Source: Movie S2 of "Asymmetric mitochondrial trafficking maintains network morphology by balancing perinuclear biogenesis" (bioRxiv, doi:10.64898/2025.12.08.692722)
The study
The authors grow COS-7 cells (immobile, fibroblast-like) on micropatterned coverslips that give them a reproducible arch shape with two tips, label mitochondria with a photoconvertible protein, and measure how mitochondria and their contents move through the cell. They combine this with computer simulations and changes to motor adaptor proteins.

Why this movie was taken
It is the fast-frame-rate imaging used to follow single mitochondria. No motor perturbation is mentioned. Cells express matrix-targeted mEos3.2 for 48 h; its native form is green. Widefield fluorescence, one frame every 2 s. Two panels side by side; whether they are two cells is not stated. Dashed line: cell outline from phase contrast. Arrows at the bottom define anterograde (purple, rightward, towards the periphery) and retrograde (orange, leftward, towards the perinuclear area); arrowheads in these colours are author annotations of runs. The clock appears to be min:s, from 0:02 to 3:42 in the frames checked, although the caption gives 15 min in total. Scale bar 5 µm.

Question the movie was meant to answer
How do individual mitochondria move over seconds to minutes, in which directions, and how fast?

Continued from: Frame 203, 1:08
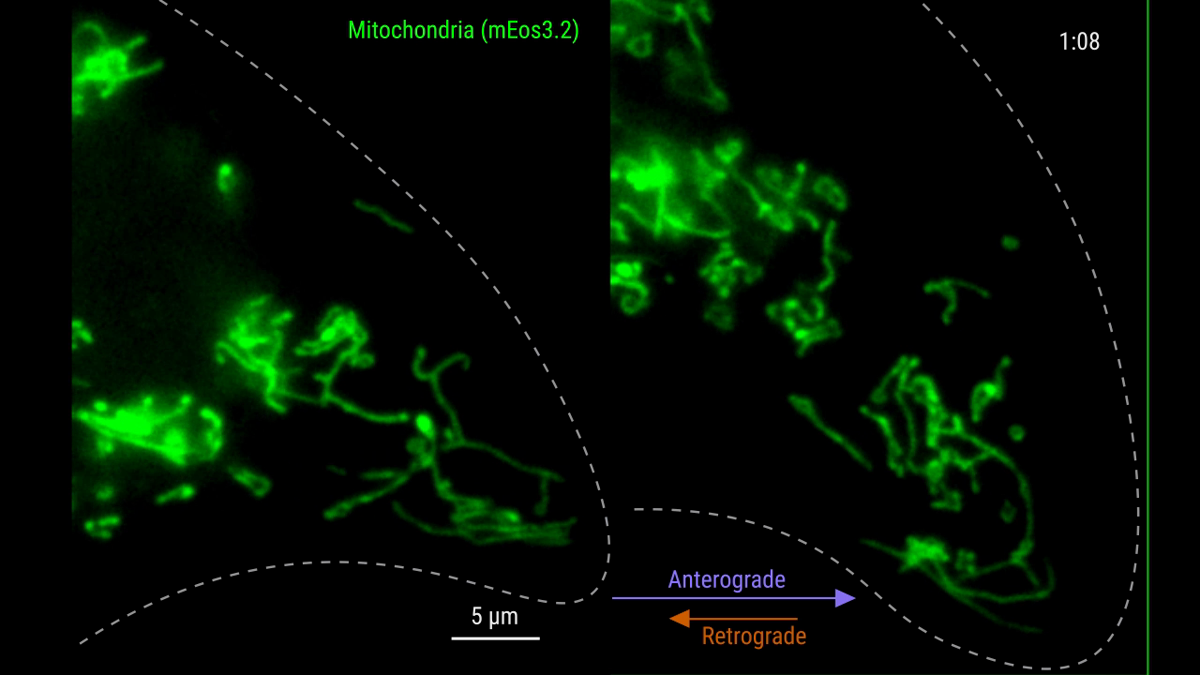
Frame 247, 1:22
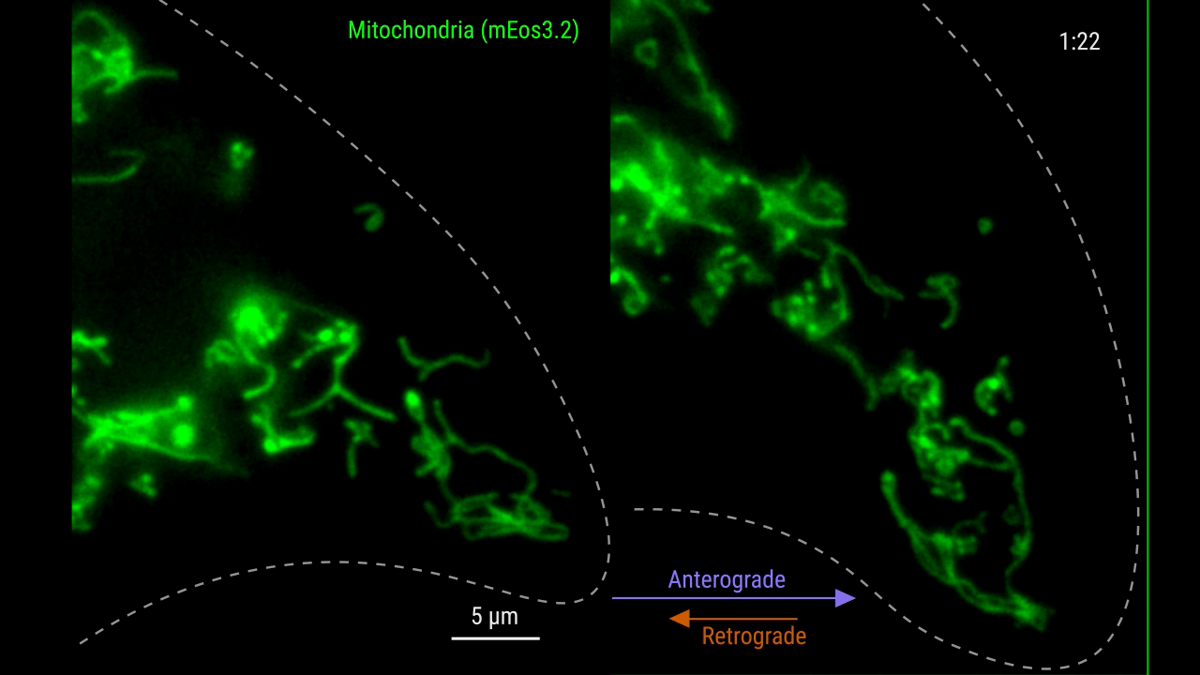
Pulling breaks connections in the first panel while building bridges, some of them short-lived, in the second. The hub keeps or regains contact with the tip tangle's swelling until about 1:20. By 1:22, a clear gap separates them, and the forked tubule beside the swelling, the former long runner, comes free. Opposing pulls followed by fission would fit, though separation of overlapping tubules could also explain these losses. Further inward, the hub swaps its lower link with the inner tangle for a thin upper strand. A piece from the perinuclear network's edge moves roughly 3 µm outward; a tubule from the inner tangle meets it briefly, then the two part.

In the second panel, the straight tubule probably swings outward past the tangle and joins or overlaps the lowest cluster, although a neighbouring strand could be its source. Two other tubules extend outward from the perinuclear side. One spans the gap to the tip tangle. The other shoots out at about 0.6 µm/s, reaches the forked mitochondrion at 1:18 and bridges to it for about 10 s, then parts and leaves a gap at 1:22. Kinesin pulling at their outer ends is plausible, and so brief a bridge need not be fusion.

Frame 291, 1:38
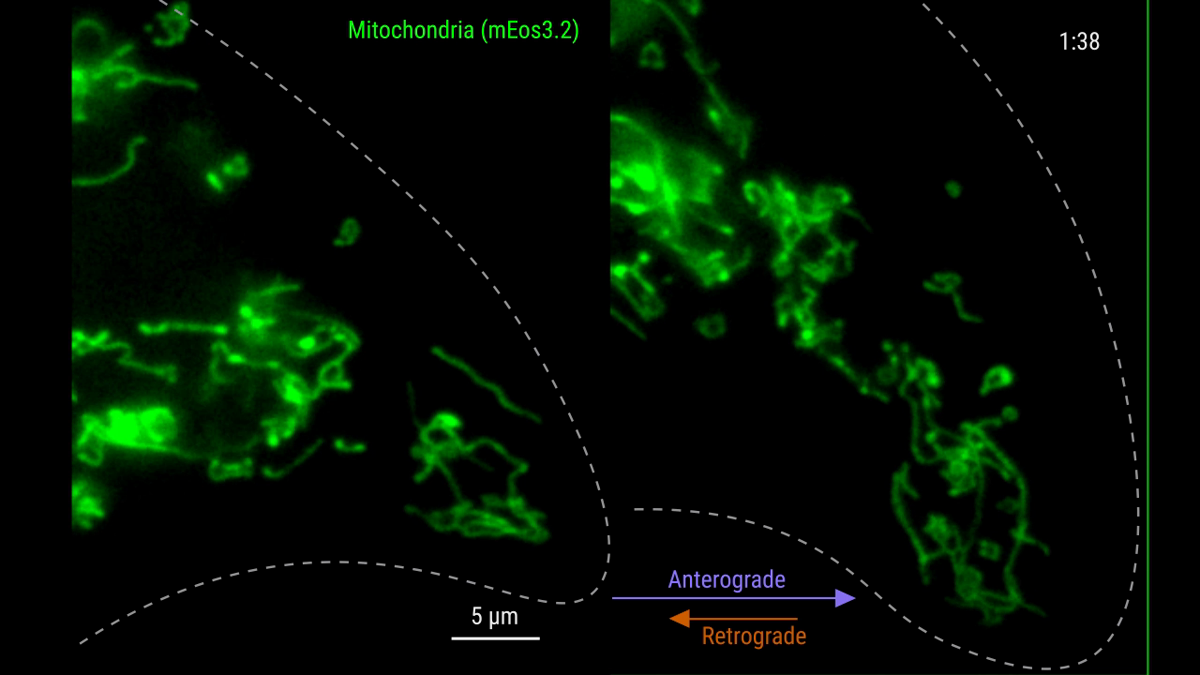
Pulling in opposite directions now takes a small mitochondrion apart. In the first panel, the forked piece below the hub first compacts, then draws out a thin tubule several micrometres inward by 1:30. By 1:32 a gap separates it from a short rod left at the outer end. Dynein pulling against a held end, followed by fission, would fit, though a second overlapping organelle is possible. The inner tangle opens too, sending a beaded tubule about 4–5 µm inward, while the hub's outer branch folds back, so neither regains the tip tangle.

Outward transport continues alongside: the forked tubule freed near the tip loses its fork, travels a few micrometres outward and straightens to about 7 µm. An isolated curl near the convex edge stretches, then recurls with little net travel.

In the second panel, the tubule nearing the forked mitochondrion withdraws, and the outer cluster pulls clear of the perinuclear mass. The tip's lowest bundle opens into loops and small pieces, with a thin strand now running to the tangle above.

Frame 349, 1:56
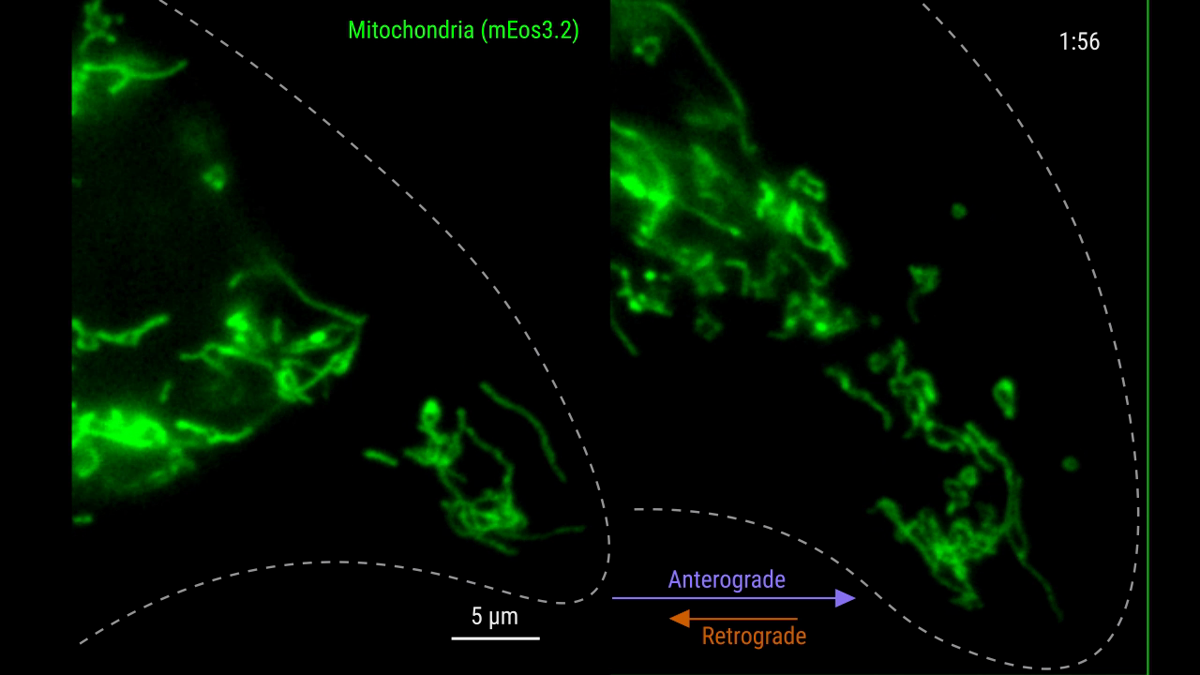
Pulling continues to exchange pieces between networks, and bridges rarely last. In the first panel, the tubule reaching inward from the inner tangle breaks free by 1:54 and withdraws about 3 µm to the perinuclear side, probably pulled by dynein until fission or disentangling released it. The isolated curl stretches, then vanishes just as a short rod appears on a strand newly drawn from the hub, so it probably moved inward and joined or overlapped it. That strand then straightens and the hub's outer edge sharpens into a corner, suggesting tension. The short rod near the tip bridges to the tip tangle at 1:44, but that link is gone by 1:48.

In the second panel, the outer cluster regains contact with the perinuclear mass, while its outward chain breaks and leaves a tubule of about 4 µm. A small round mitochondrion drifts roughly 4 µm toward the convex edge, so outward travel does not require visible stretching. The tip loops condense, yet one strand extends outward, showing that opposing pulls persist there.

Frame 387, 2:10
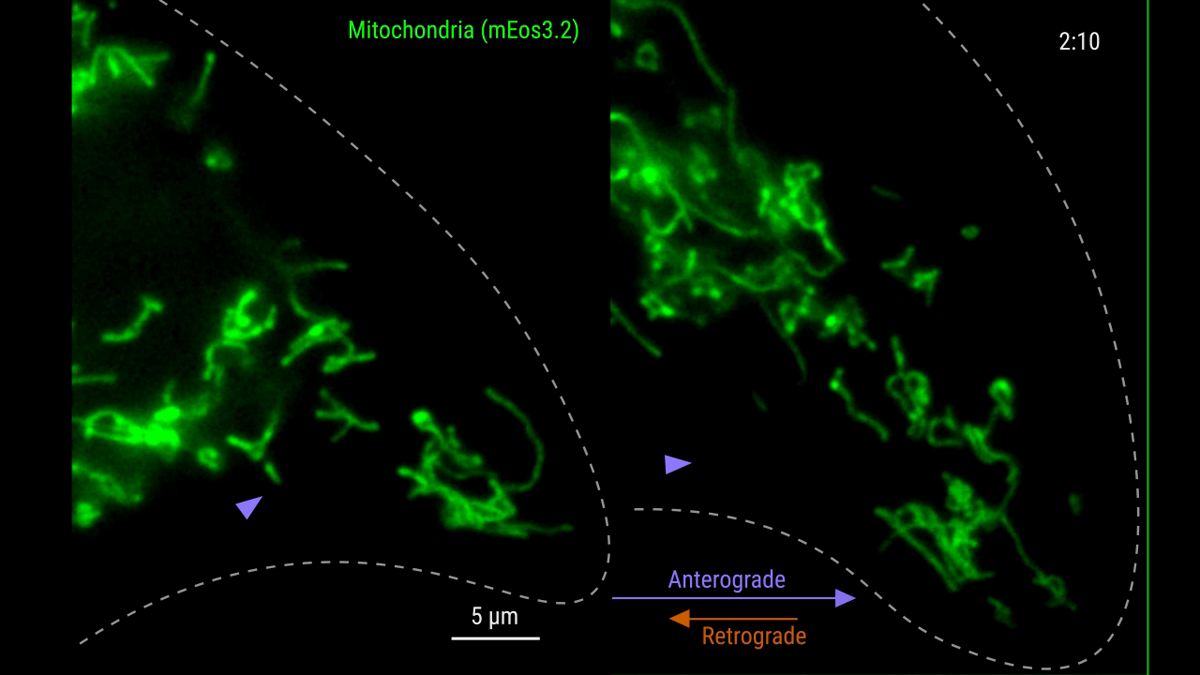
The first cell's hub breaks up, so transport and division are now turning a network into separate cargoes. At about 1:58 a thick tubule links the hub to the perinuclear mass. Its inner end then lets go and bends toward the concave edge, and by 2:08 a compact ring-like piece, probably from the hub's lower part, lies a few micrometres away on that side. By 2:10 it has opened into a forked tubule, with a short rod ahead at the new anterograde arrowhead. The hub's sharp corner slackens as this happens, and a branched piece frees itself on the outer side. Motor pulling with fission would explain this, though overlapping mitochondria may simply be separating.

The tip tangle instead gains contacts: the short rod bridges to it again, and the long tubule curves until its outer end meets it.

In the second panel, a perinuclear strand reaches the small isolated mitochondrion at 2:00, then breaks by 2:04, leaving a longer piece outside. That could pass material outward, but matrix label cannot prove fusion. The tip's outward strand bunches at its end, and a small piece appears beside it.

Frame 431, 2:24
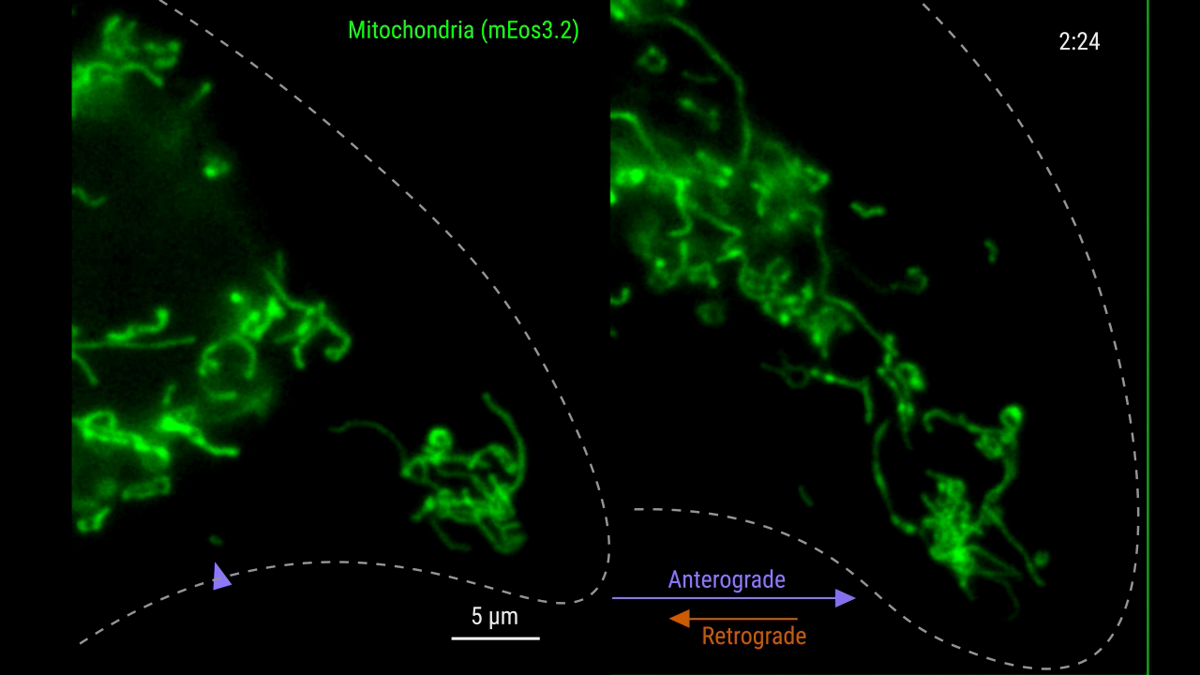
Motors now return pieces shed by the first cell's hub to several networks, so its breakup at 2:10 was partly redistribution. Near the concave edge, the short rod moves ahead and a compact piece joins it in a chain, which parts again by 2:14. The rod then runs about 4 µm inward along the marked retrograde path in about 4 s, probably on dynein, while a perinuclear strand reaches the compact pair left behind and has drawn it in by 2:18. The branched outer piece stretches until it nearly spans from the perinuclear side to the tip tangle at 2:12. It then seems to break, one part staying with the tip and the other with perinuclear strands, as if opposite pulls had shared it out. The tip tangle condenses, then sends a thin inward tubule that curls, while the hub's lower arch closes into a ring.

In the second panel, a thin rod on the convex side runs about 9 µm inward between 2:12 and 2:18, marked retrograde, with a pause midway. On the concave side, a tiny mitochondrion hovers, then travels about 6 µm outward in 10 s after 2:20, reaching about 1.4 µm/s, as if a motor had engaged late. Perinuclear strands reach the outer cluster, and two tubules almost bridge the gap to the tip by 2:22; a small gap remains at 2:24, so fusion is unproven.

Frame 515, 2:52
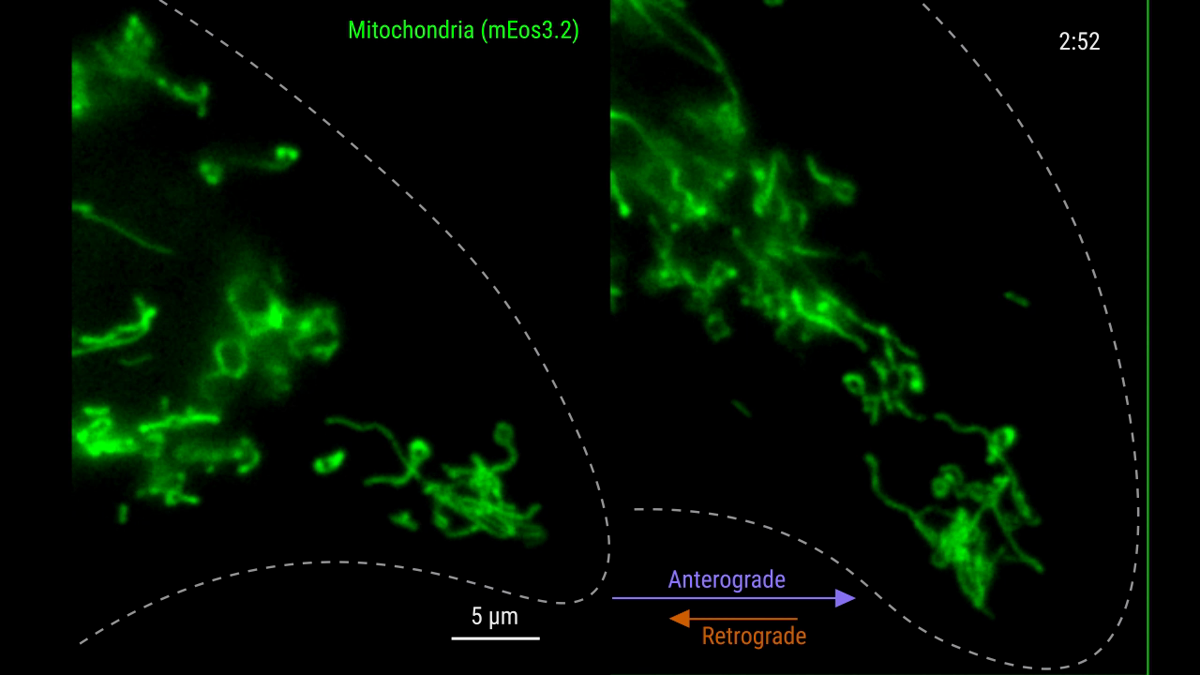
Motors now carry small, separate mitochondria in both directions while the larger networks mostly rearrange. In the second panel, the tiny mitochondrion that ran outward reaches the tip's inward strand just after 2:24 and joins or slips over it. Another rod then leaves the perinuclear side and travels about 12 µm outward by 2:40, averaging 0.2 µm/s with pauses, before rounding up and turning back. The tip's inward strand sheds a small piece, probably by fission, and at 2:46 the two meet, both marked retrograde. They part again: one covers about 5 µm toward the perinuclear network in 4 s, while the other stops 3–4 µm further inward by 2:52. Which is which is lost in the meeting, but net pull has switched from kinesin to dynein. The near-continuous chain loses its forked tubule, which straightens outward, probably joining or overlapping the tip's inward strand; a gap remains.

In the first panel, a tiny mitochondrion near the concave edge creeps about 9 µm outward by 2:46, at only about 0.1 µm/s, so its motors probably engage intermittently. A compact mitochondrion appears outside the perinuclear network only after 2:46, probably by a rapid outward run. The hub's arch reopens, then closes into a smaller ring. Nearer the convex edge, a dumbbell forms from two bright ends joined by a thin strand and stretches to over 4 µm, as expected if its ends are pulled apart.

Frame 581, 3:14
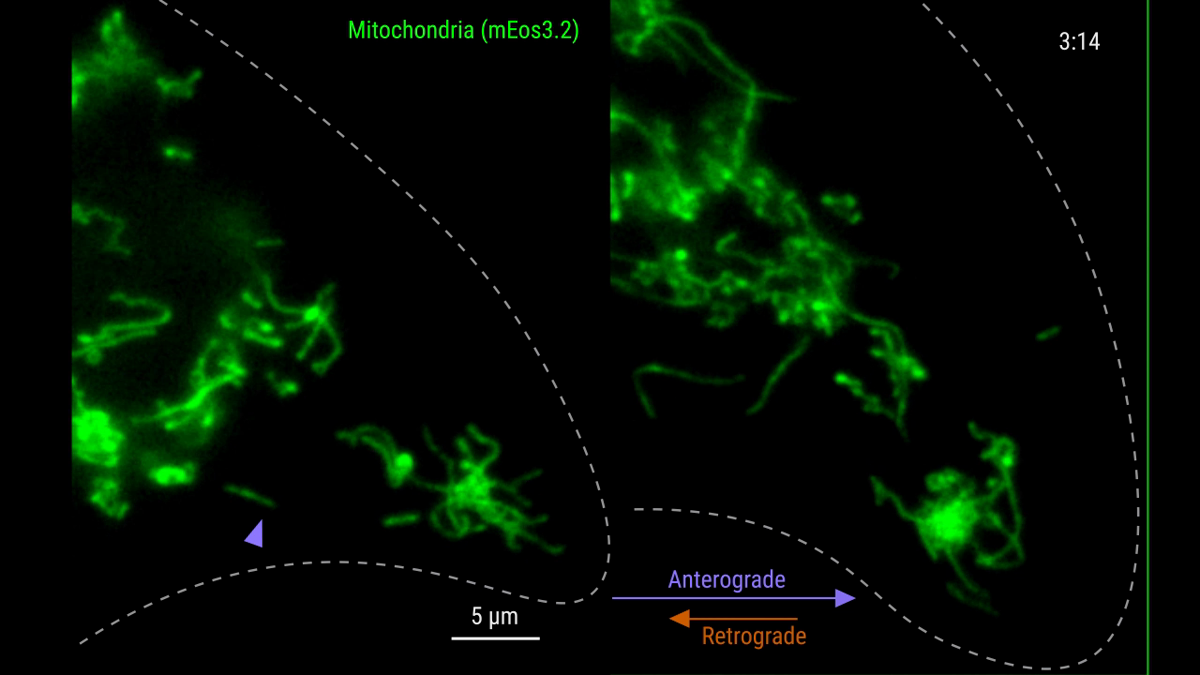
Motors reverse or reconnect much of what had separated, and one pull now ends in division. In the first panel, the compact mitochondrion that appeared after 2:46 goes back about 5 µm inward, mostly within some 6 s, and settles at the perinuclear edge by 2:58, probably on dynein, so its outward trip delivered nothing lasting. After 3:10 a bright compact mitochondrion at that edge, probably the same one, grows a thin tail outward, and by 3:14 the tail is free as a rod about 3 µm long, marked anterograde. Kinesin pulling on a held body would explain this; in COS-7 cells, pulling force is known to draw out such tails and make some of them divide off (PMC10998583). The dumbbell loses its bridge by 2:54 and one compact piece remains further inward; recoil is plausible, but its outer end may have left the focal plane.

The hub's rings open, and by 3:10 perinuclear strands reach its lower part, while its outer part becomes a branched star. Above it, a tiny rod repeatedly changes orientation with little net travel, as does one near the second panel's convex edge, which suggests loose or intermittent track attachment.

In the second panel, a tubule emerges along the concave side by 3:02 and extends outward into a bent strand; another is present by 3:14. The tip tangle condenses, and its gap to the outer cluster persists.

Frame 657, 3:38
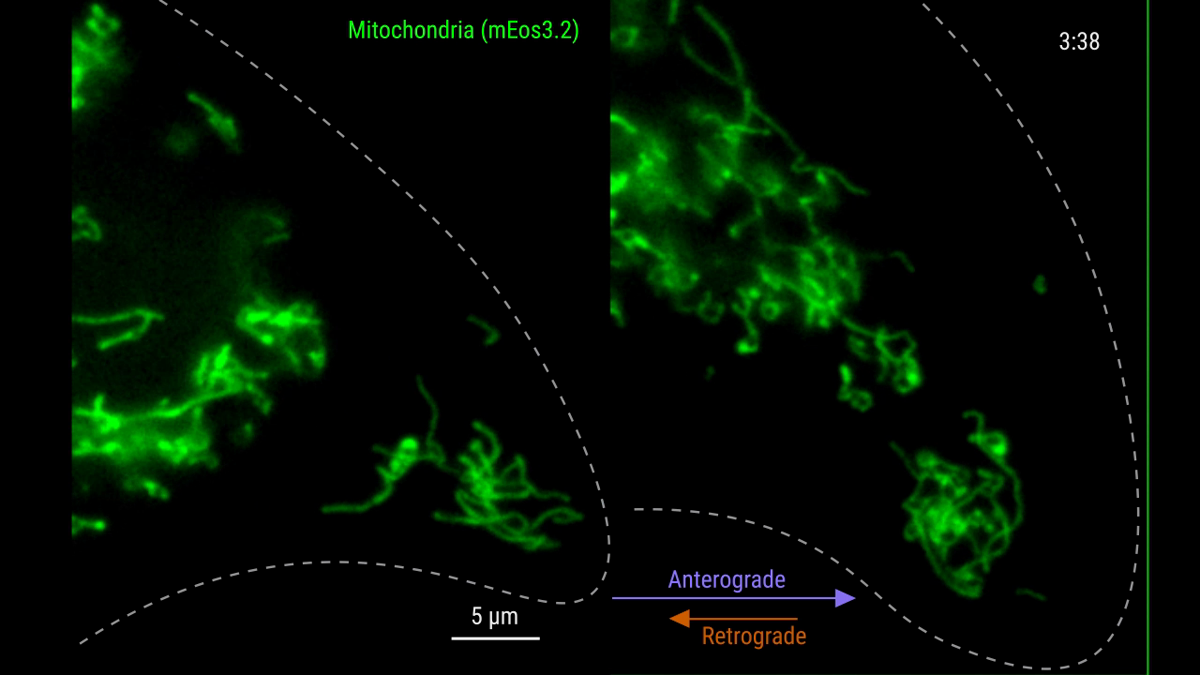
Outward transport now ends in what looks like lasting joining. In the first panel, the marked rod runs roughly 4 µm outward by 3:18 and meets a short rod end to end. From 3:22 they bend, straighten and move as one tubule, which makes fusion more likely than chance overlap. By 3:38 its outer end also reaches the bright swelling near the tip.

Nearby, a very thin, faint tubule about 9 µm long shoots toward the convex edge by 3:22, probably drawn out by kinesin. Its free end curls inward, a small piece marked anterograde appears to meet it at 3:30, and by 3:38 only about 5 µm remains, so the extension was mostly reversible. The swelling loses its direct link to the tip tangle by 3:26. The hub's star closes into a ring, then compacts.

In the second panel, the concave-side tubules fold and withdraw inward, so most of that outward reach was temporary. The tip tangle opens into loops, still separated from the outer cluster.

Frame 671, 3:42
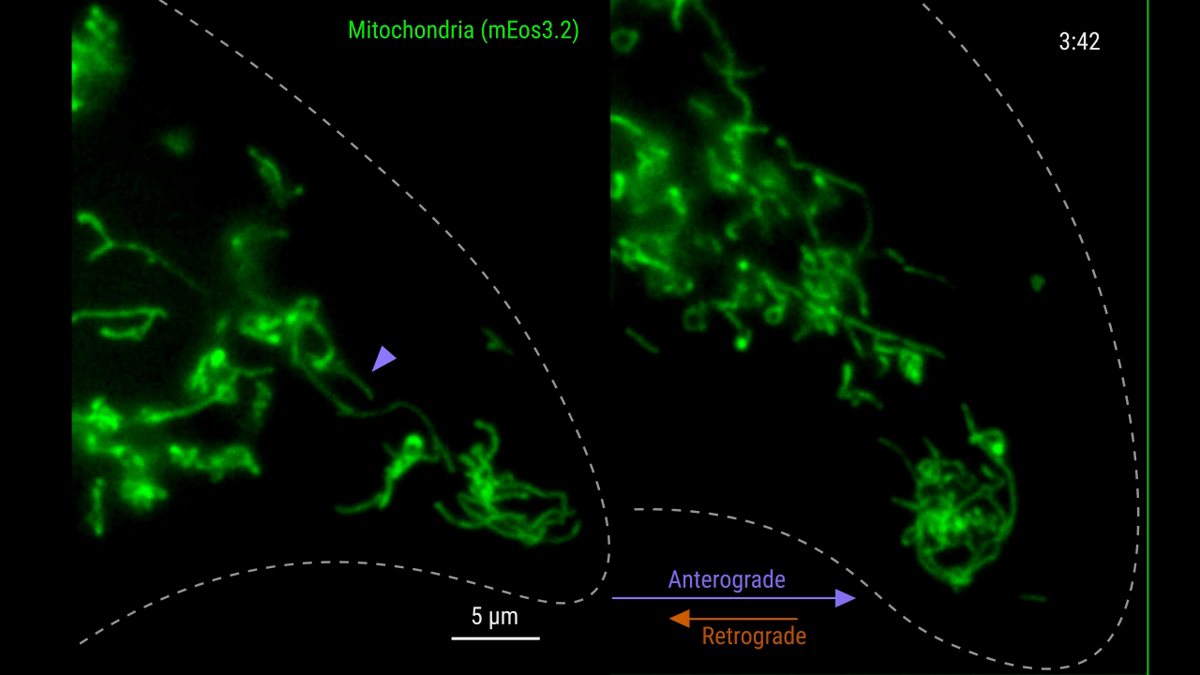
Pulling from both sides now builds a thin bridge in the first panel. The compact hub sends out a fine tubule along the marked anterograde path, about 3–4 µm by 3:40, probably drawn by kinesin while the hub holds its base. The faint tubule left near the tip swings its free end inward to meet it, and by 3:42 the two look continuous. Contents could then pass from the perinuclear side to the tip, but the contact is too new to call fusion. A second strand follows from the hub, and a forked perinuclear mitochondrion extends a thin tubule of about 6 µm toward it. Nearer the convex edge, a short mitochondrion instead travels about 6–7 µm outward as one unit by 3:40, at about 1 µm/s, then slips back by about 2 µm.

In the second panel, perinuclear and outer-cluster strands stretch outward, but the tip tangle stays separate. Over the movie, bidirectional runs, reversals and short-lived contacts have redistributed mitochondria, without an obvious one-way flow.

